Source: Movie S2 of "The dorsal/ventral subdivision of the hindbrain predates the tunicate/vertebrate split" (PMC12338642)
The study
The authors compare the larval hindbrain of Ciona robusta with that of vertebrates, using connectome data, gene expression, development and calcium imaging. They focus on the ascending motor ganglion interneurons (AMGs), a small dorsal hindbrain group of six inhibitory (VGAT-positive) neurons around one excitatory neuron.

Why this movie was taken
To record calcium in the inhibitory AMGs of a larva; no stimulus is described. One-cell embryos were electroporated with VGAT>jGCaMP6f, so VGAT-expressing neurons can carry the calcium sensor (green, brighter when calcium rises); expression is not limited to the AMGs. The larva, 24-26 h after fertilization, was mounted under a raised coverslip and imaged by fluorescence microscopy with a 20X lens at about 18 °C. Single panel; anterior is to the right, according to the figure made from this movie. The white arrow labelled AMG marks the AMG group; other bright structures are not labelled. 47 s recorded at 8.7 frames/s (about 0.115 s per frame), played at 5X. No scale bar or clock.

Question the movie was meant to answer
Does fluorescence in the AMG group change over time, and if so, where and with what timing?

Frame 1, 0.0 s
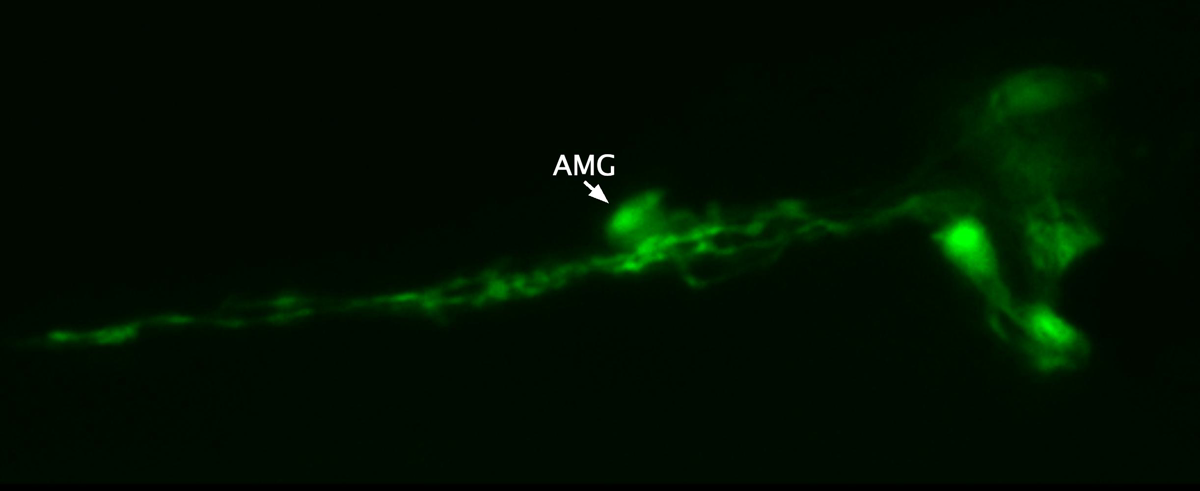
The inhibitory AMGs sit on the dorsal side of the motor ganglion, the larva's hindbrain, between the brain vesicle in front and the tail nerve cord behind. Connectome work in Ciona shows that AMGs receive input relayed from peripheral sensory neurons and contact both motor ganglion neurons and brain targets. Their VGAT loads inhibitory transmitter (GABA or glycine) into vesicles, so their firing should restrain their partners. When such a neuron fires, calcium enters through voltage-gated channels and jGCaMP6f brightens, then dims over a fraction of a second to seconds as calcium is cleared. With no described stimulus, the recording asks whether the group is active on its own, and whether its cells act together or in turn.

At the start, the arrowed AMG somata protrude dorsally from a bundle of beaded neurites that runs forward toward the brain and back toward the tail. The posterior part of the group is brightest and grades into dimmer neighbouring material, so cell borders are hard to resolve. Several unlabelled anterior VGAT cells, probably brain vesicle neurons, are also bright. One frame cannot separate high calcium from high sensor expression, which is often mosaic after electroporation, or from focus; only change over time will reveal activity.

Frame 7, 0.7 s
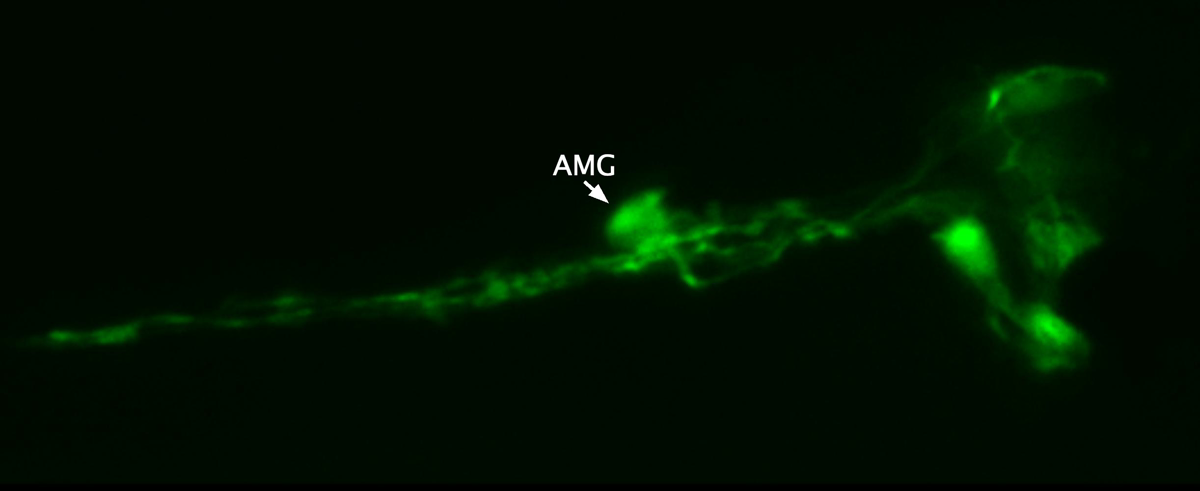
At least one inhibitory AMG has probably begun to fire, and calcium is rising in its soma and along a connected set of neurites. The first gain, at 0.3-0.5 s, is in a fine process along the edge of the dorsal-most labelled structure in the brain vesicle. The anterior AMG soma, the process that loops ventrally from it, its forward continuation and a thin fibre climbing into the brain vesicle follow within a frame or so. By 0.7 s the anterior soma is about 60% brighter than at the start and the brain process about twice as bright. A climb over three or four frames, rather than one jump, suggests several spikes in a row.

The bright ventral brain cells do not change, which argues against a focus or illumination shift. One thin strand in the tail bundle gains slightly at 0.7 s, so a second, weaker pathway may be active too. Thin neurites probably show the rise first because little volume dilutes the entering calcium. The route fits an ascending AMG axon carrying inhibition to the brain, but a brain neuron projecting back is possible: at this sampling, direction is unresolved.

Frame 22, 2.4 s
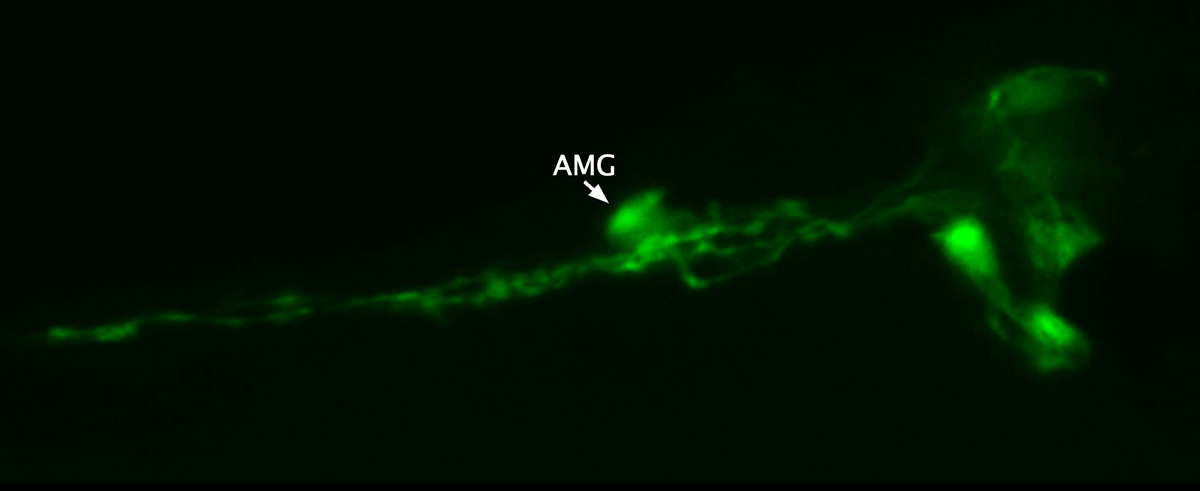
The AMG circuit is probably firing in brief, repeated bursts. The calcium signal sags by 0.9 s, recovers at about 1.3 s, then drains away through 2.4 s. The second rise involves the same set as the first: the AMG somata, the ventral loop, and the fine process in the dorsal brain vesicle. This repeated coupling strengthens the idea that they belong to one neuron or a few tightly linked ones, though direction remains unresolved because they still rise together at this sampling.

After 1.3 s no further rise is evident, and the fading over about a second fits pumps and buffers clearing calcium, together with the sensor's own slow release of calcium. The loop and the brain process thin out, while the less bright part of the AMG group dims and leaves the posterior soma standing out. That soma may simply hold more sensor. The ventral brain cells stay nearly steady, so the decline is not general bleaching or loss of focus.

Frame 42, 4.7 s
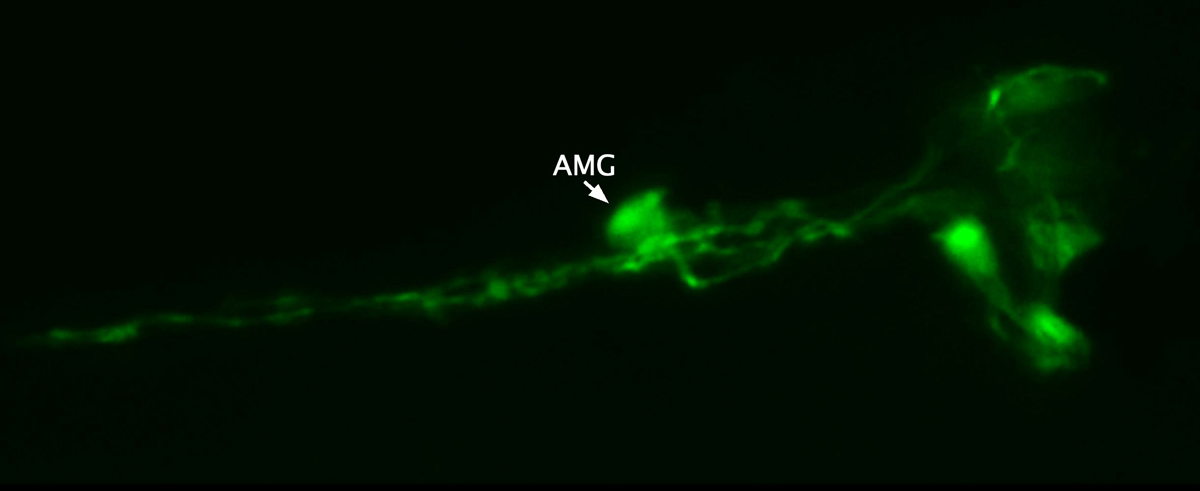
The AMG circuit fires once weakly and then, after a pause of about 1.7 s, much more strongly. At 2.75 s a small joint rise lifts the dorsal brain process by about 15% and the anterior AMG soma and ventral loop by 6-7% in a single frame, and it is largely gone within about half a second. Calcium otherwise drains until 4.4 s. From 4.5 s the soma, loop, dorsal brain process and the thin fibre climbing into the brain vesicle all brighten together, and they are still climbing at 4.7 s. The small single-frame step could be one spike; a climb over successive frames is more like a train.

Within the group, the anterior, formerly dimmer part gains about half its brightness and almost matches the posterior soma, which gains only about a tenth. The active cell or cells therefore probably lie anteriorly, while the posterior soma probably holds more sensor, though overlapping cells cannot be separated. The ventral brain cells stay steady, so the activity remains selective among VGAT neurons.

This is the fourth joint rise, which strengthens the case for intermittent activity without a described stimulus. Whether the AMGs generate it or receive it from upstream neurons remains open.

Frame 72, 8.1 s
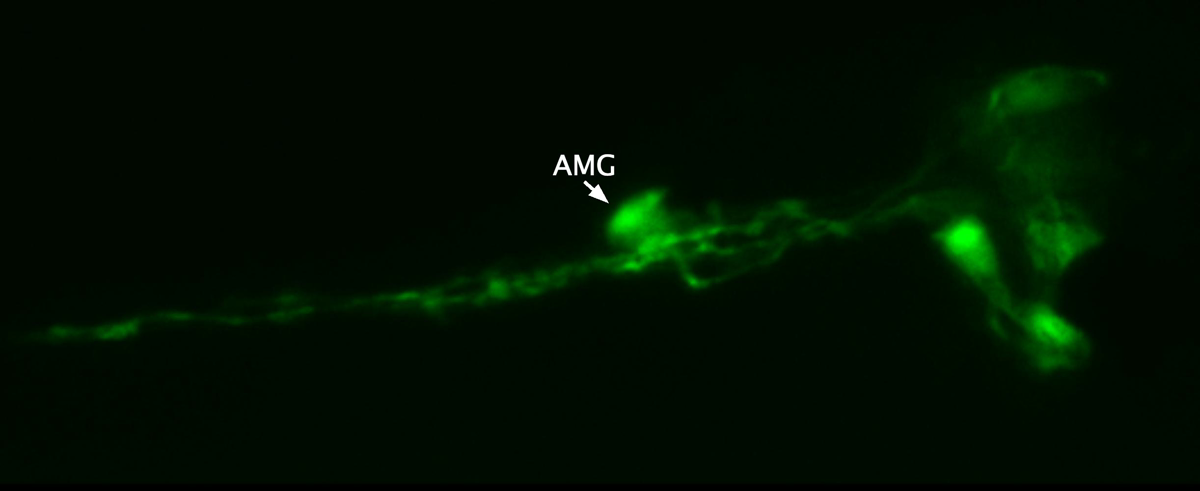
The active AMG circuit climbs to a peak, then fires at least twice more as its calcium runs down. The biggest step of this episode comes at 4.8 s, when the anterior AMG soma gains nearly 30% in one frame, with the loop and dorsal brain process near their maximum too. At that same frame one strand of the tail bundle brightens faintly, as at 0.7 s, so a second pathway may share the drive when firing is strongest.

Further single-frame rises follow at 5.6 and 6.8 s, smaller but joint: each lifts the soma, ventral loop and dorsal brain process together, the brain process by about 11% and then 20%. Between and after them calcium falls, until by 8.1 s the fibre climbing into the brain vesicle is faint again and the posterior soma stands out within the group. The ventral brain cells hold nearly steady.

The long signal is therefore largely repeated firing rather than slow clearance, although residual calcium from the big opening burst also contributes. If these are AMG axons, the brain received a strong pulse of inhibition followed by weaker ones about 1.1 s apart.

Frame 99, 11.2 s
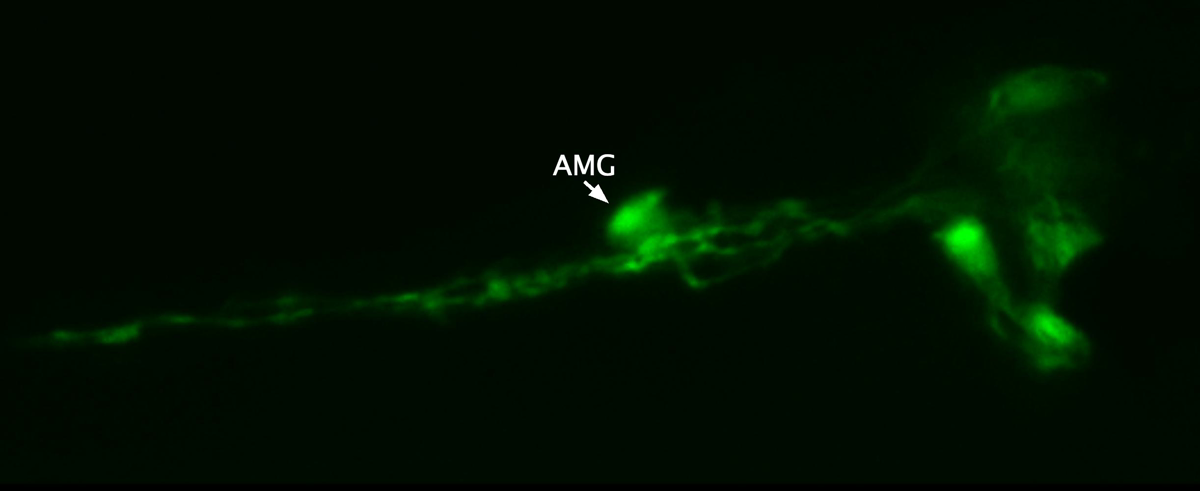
The AMG circuit goes quiet for about four seconds, then stirs weakly at the end. Calcium drains from the ventral loop, which thins until about 10.2 s and is then nearly flat, and the fibre climbing into the brain vesicle and the dorsal brain process fade with it. The posterior AMG soma stays bright, consistent with high sensor content, and the ventral brain cells drift down only slightly, so bleaching is unlikely to explain the selective loss in the loop.

At 11.0-11.1 s the dorsal brain process rises by nearly a fifth, the ventral loop by about a tenth and the anterior AMG soma by less, and the signal slips back slightly at 11.2 s. A single spike or a subthreshold depolarization that opens a few calcium channels could do this; it is real but much smaller than most earlier discharges.

Discharges began near 0.3, 1.2, 2.75, 4.5, 5.6 and 6.8 s and were then followed by more than four seconds without another, which argues against a fixed-period pacemaker. Irregular upstream input or irregular intrinsic bursting would both fit. During this lull, AMG inhibition of its partners is probably weak.

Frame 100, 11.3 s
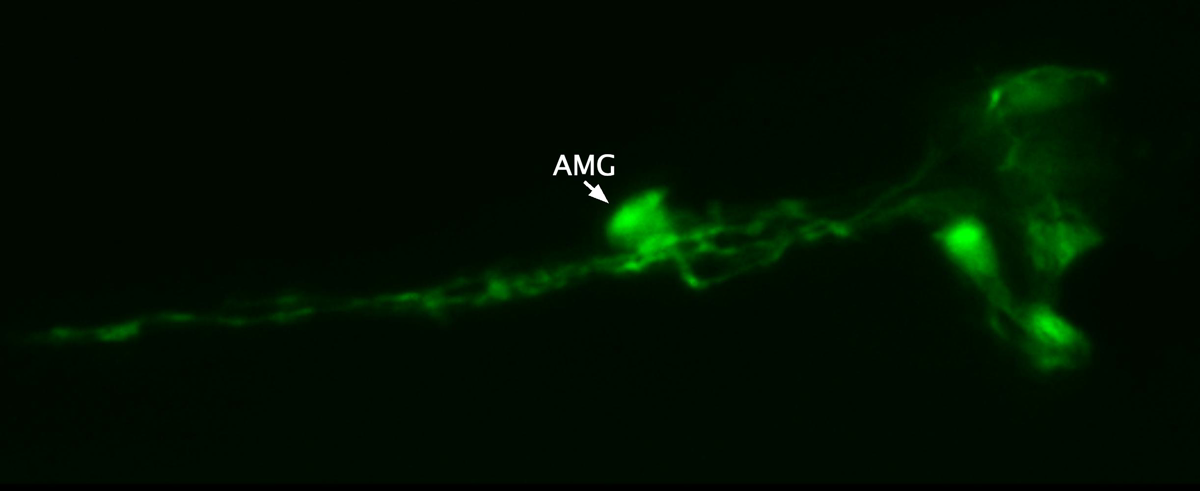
The AMG circuit fires fully again, about 0.3 s after its weak stir and 4.6 s after its last clear discharge. Within a single frame interval, about 0.115 s, calcium jumps in the ventral loop, its forward continuation, the fibre climbing into the brain vesicle and the fine process along the dorsal brain structure. The anterior AMG soma gains about a third and the brain process more than half, while the ventral brain cells and tail neurites hold steady.

Calcium diffusing along a neurite could not cover this path so quickly. An electrical signal, probably spikes, must have swept it and opened calcium channels along its length. The dorsal brain process stands out most, as expected if it carries thin, channel-rich terminals, whereas a soma's larger volume dilutes early calcium entry. The stronger neurite signal therefore does not show that firing began in the brain, and direction stays unresolved.

This seventh clear joint rise recruits the same route after another irregular interval.

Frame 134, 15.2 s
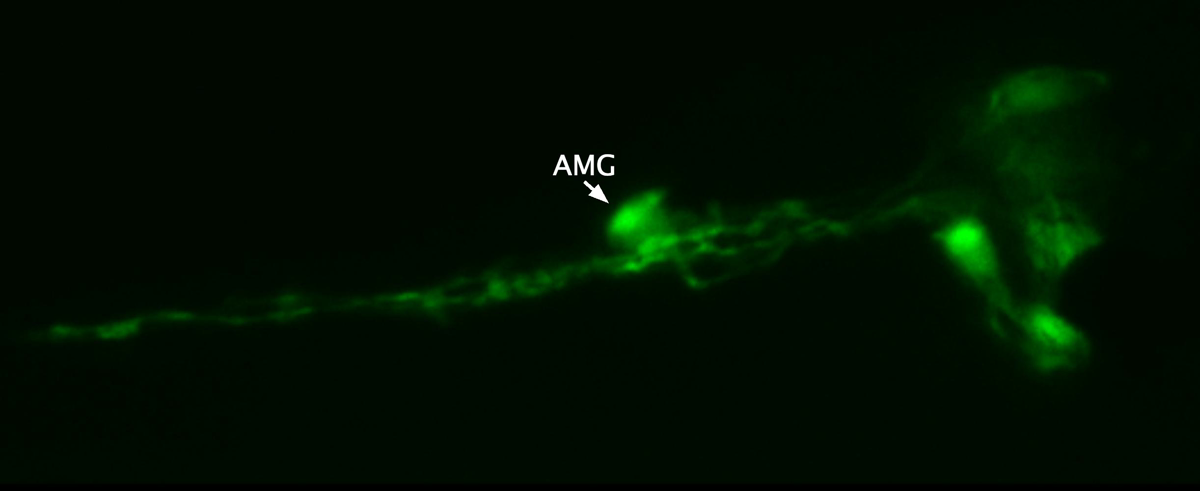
The AMG circuit's seventh discharge is short, and an eighth follows it 1.7 s later. More than half of the rise is gone within about 0.6 s, and the ventral loop, the fibre climbing into the brain vesicle, the dorsal brain process and the anterior AMG soma have all dimmed by 12.6 s. At 13.1 s, after a slight lift one frame earlier, all of them jump again within a single frame interval. This is a full discharge about three quarters the size of the one at 11.3 s: the dorsal brain process gains about 40% and the soma and loop over 20%. It then decays in the same way, and the route is faint again by 15.2 s. The ventral brain cells stay steady throughout.

The pair resembles those of the first seconds: a discharge followed by another before calcium has fully cleared. Either lingering depolarization in the AMGs or repeated upstream input could do this. Each rise decays quickly on its own, which supports the idea that the long signal after 4.7 s came from several discharges rather than from slow clearance.

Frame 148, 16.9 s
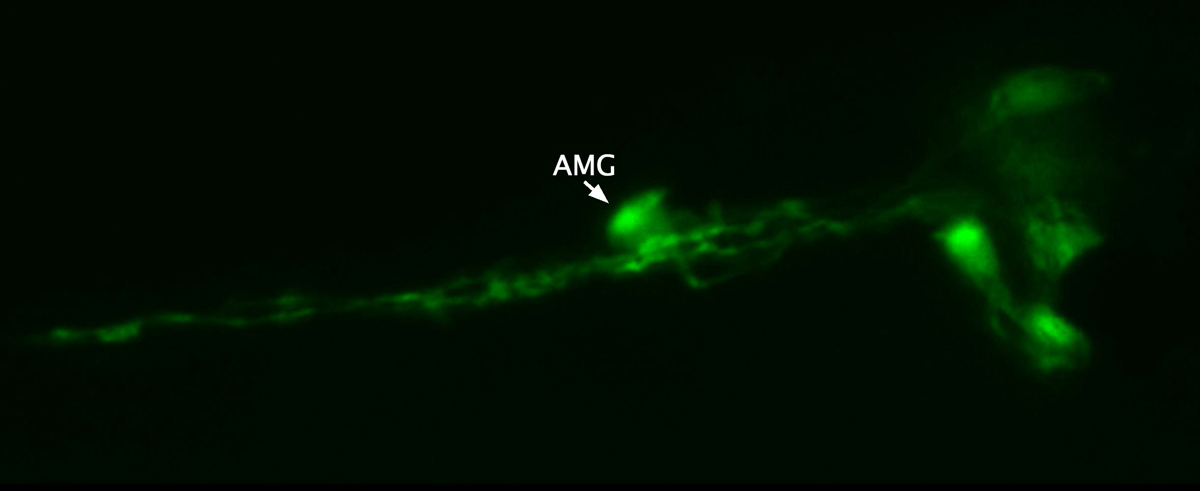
The AMG circuit stays quiet, and calcium left from the eighth discharge finishes draining. The ventral loop and the fibre climbing into the brain vesicle dim slightly further, with most of the loss already past by 15.2 s. The AMG somata and the dorsal brain process are almost flat. No part of the route brightens again, so the pair at 11.3 and 13.1 s did not lead to sustained firing.

The loop never disappears. Its remaining glow is probably the sensor's resting fluorescence, so this level is close to the circuit's baseline. The ventral brain cells and tail neurites also hold steady, but a steady signal does not prove that they are silent: sparse spikes in a bright, sensor-rich soma could go undetected.

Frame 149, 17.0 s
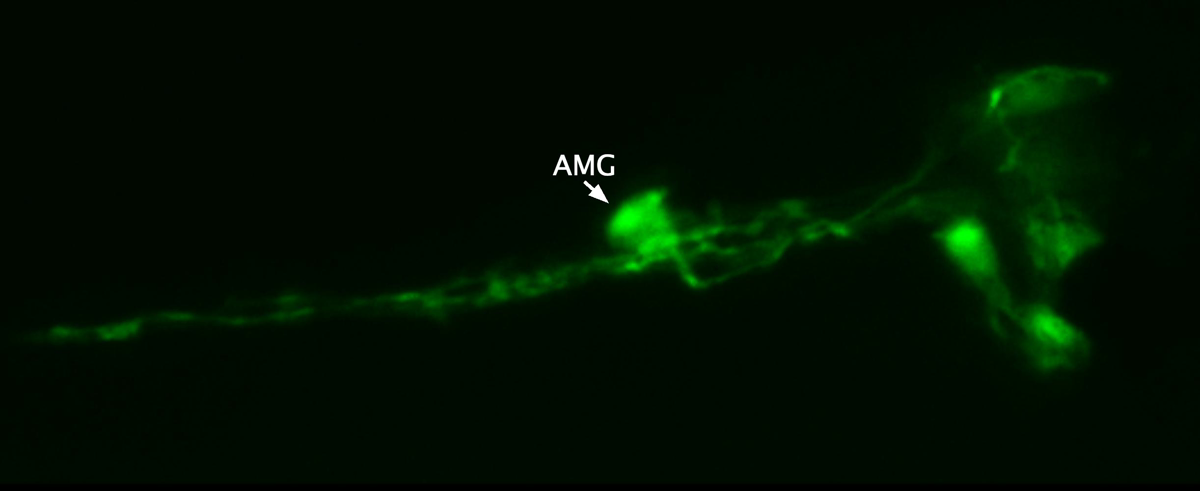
The AMG circuit fires a ninth time, with the largest single-frame jump so far. The anterior AMG soma gains about 60%, the ventral loop about 70%, and the fine dorsal brain process more than doubles, while the fibre climbing into the brain vesicle lights up and the ventral brain cells hold steady.

The brightened loop now runs without an obvious break from the base of the anterior AMG soma, and no brain vesicle cell body gains comparably, so an AMG cell is the likeliest source, although overlap in this projection could mimic that join. In the brain, the active process has a bright swelling and a side branch running ventrally, resembling an axon's terminal arbor. One strand of the tail bundle shares the jump faintly, as it did at 0.7 and 4.8 s; at the smaller discharges it did not. It may belong to a second neuron recruited by strong drive. The main output still goes forward, to the brain. Spike direction is too fast to resolve.

This onset comes 3.9 s after the last. Gaps have so far ranged from 0.8 to 4.6 s, so the discharges come in bouts rather than to a steady rhythm.

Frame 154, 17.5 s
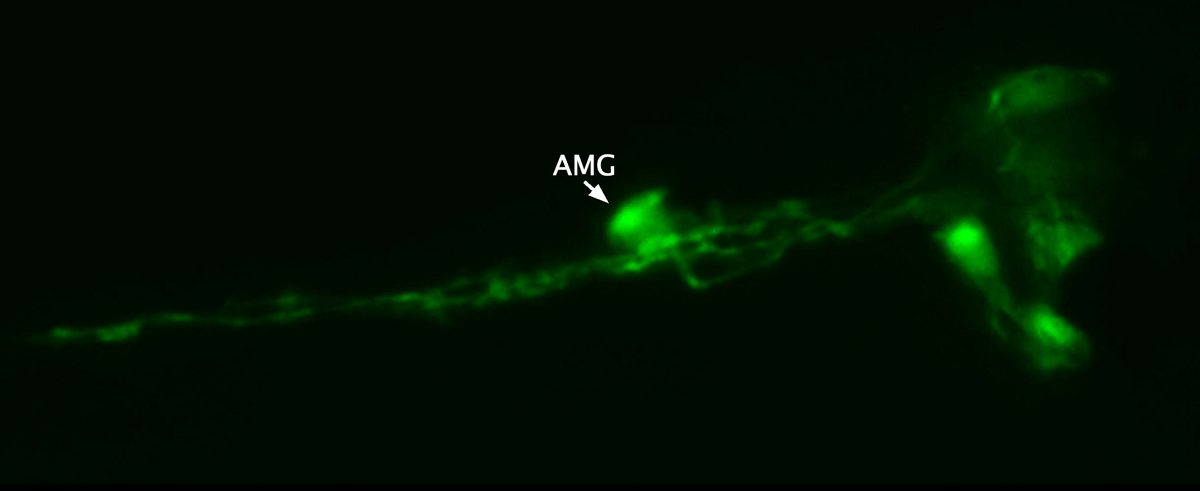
The AMG circuit's ninth discharge is brief: calcium begins falling at once and more than half of the rise is gone within about half a second. The fine dorsal brain process and its ventral side branch dim by 17.1-17.2 s and are faint by 17.5 s. The ventral loop and the fibre climbing into the brain vesicle fade steadily alongside, and the anterior part of the AMG group dims with them. The faint gain in the tail strand is gone too, and the ventral brain cells hold steady.

So rapid a fall, with no plateau or second rise so far, suggests one spike or a very short burst. Thin neurites can clear calcium quickly because they have much membrane, and therefore pump area, for their volume; the sensor's own release probably limits how fast the fall appears. This is the decay of a discharge left to itself, and it is much shorter than the signal after 4.7 s, which repeated discharges prolonged. The side branch fades with the main process, as expected if both belong to one arbor. If this is AMG output, inhibition of its brain targets was probably a short pulse.

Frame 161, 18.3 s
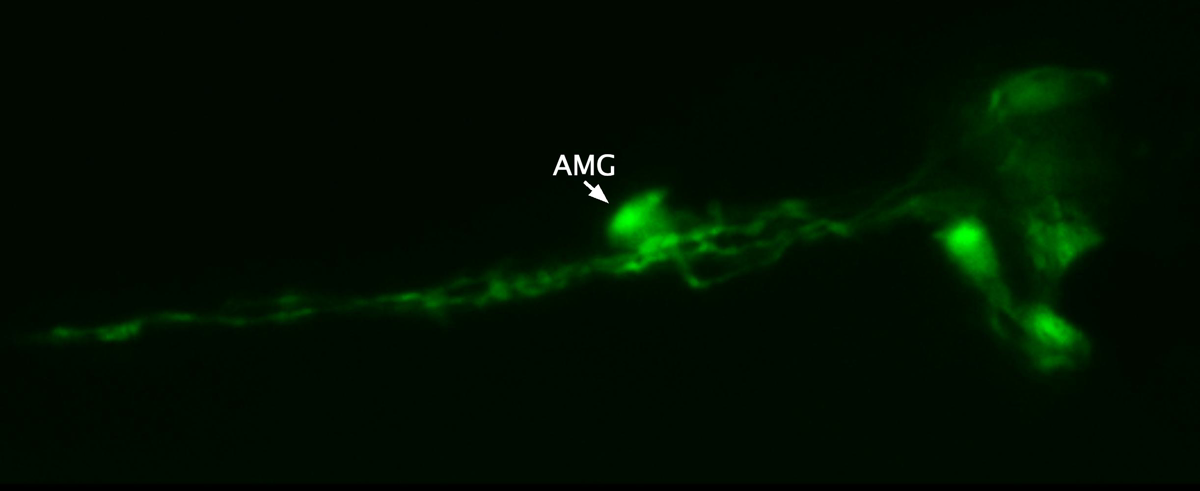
The AMG circuit stays quiet after its ninth discharge, and calcium clearance enters a slower tail. The ventral loop and its forward continuation dim a little further through 18.3 s, while the anterior AMG part, the fibre climbing into the brain vesicle and the dorsal brain process lose only a little more signal. Most of the fall had already happened by 17.5 s. A fast drop followed by a slow tail is expected when pumps and buffers remove most of the calcium and the remainder, together with calcium still bound to the sensor, drains more gradually.

No second discharge has come 1.3 s after onset, unlike the first episode, in which calcium rose again after about 0.8 s. A follow-up is therefore not an obligatory part of each discharge at that delay, although the one at 11.3 s was followed by another only after 1.7 s. The posterior AMG soma and ventral brain cells remain nearly steady.

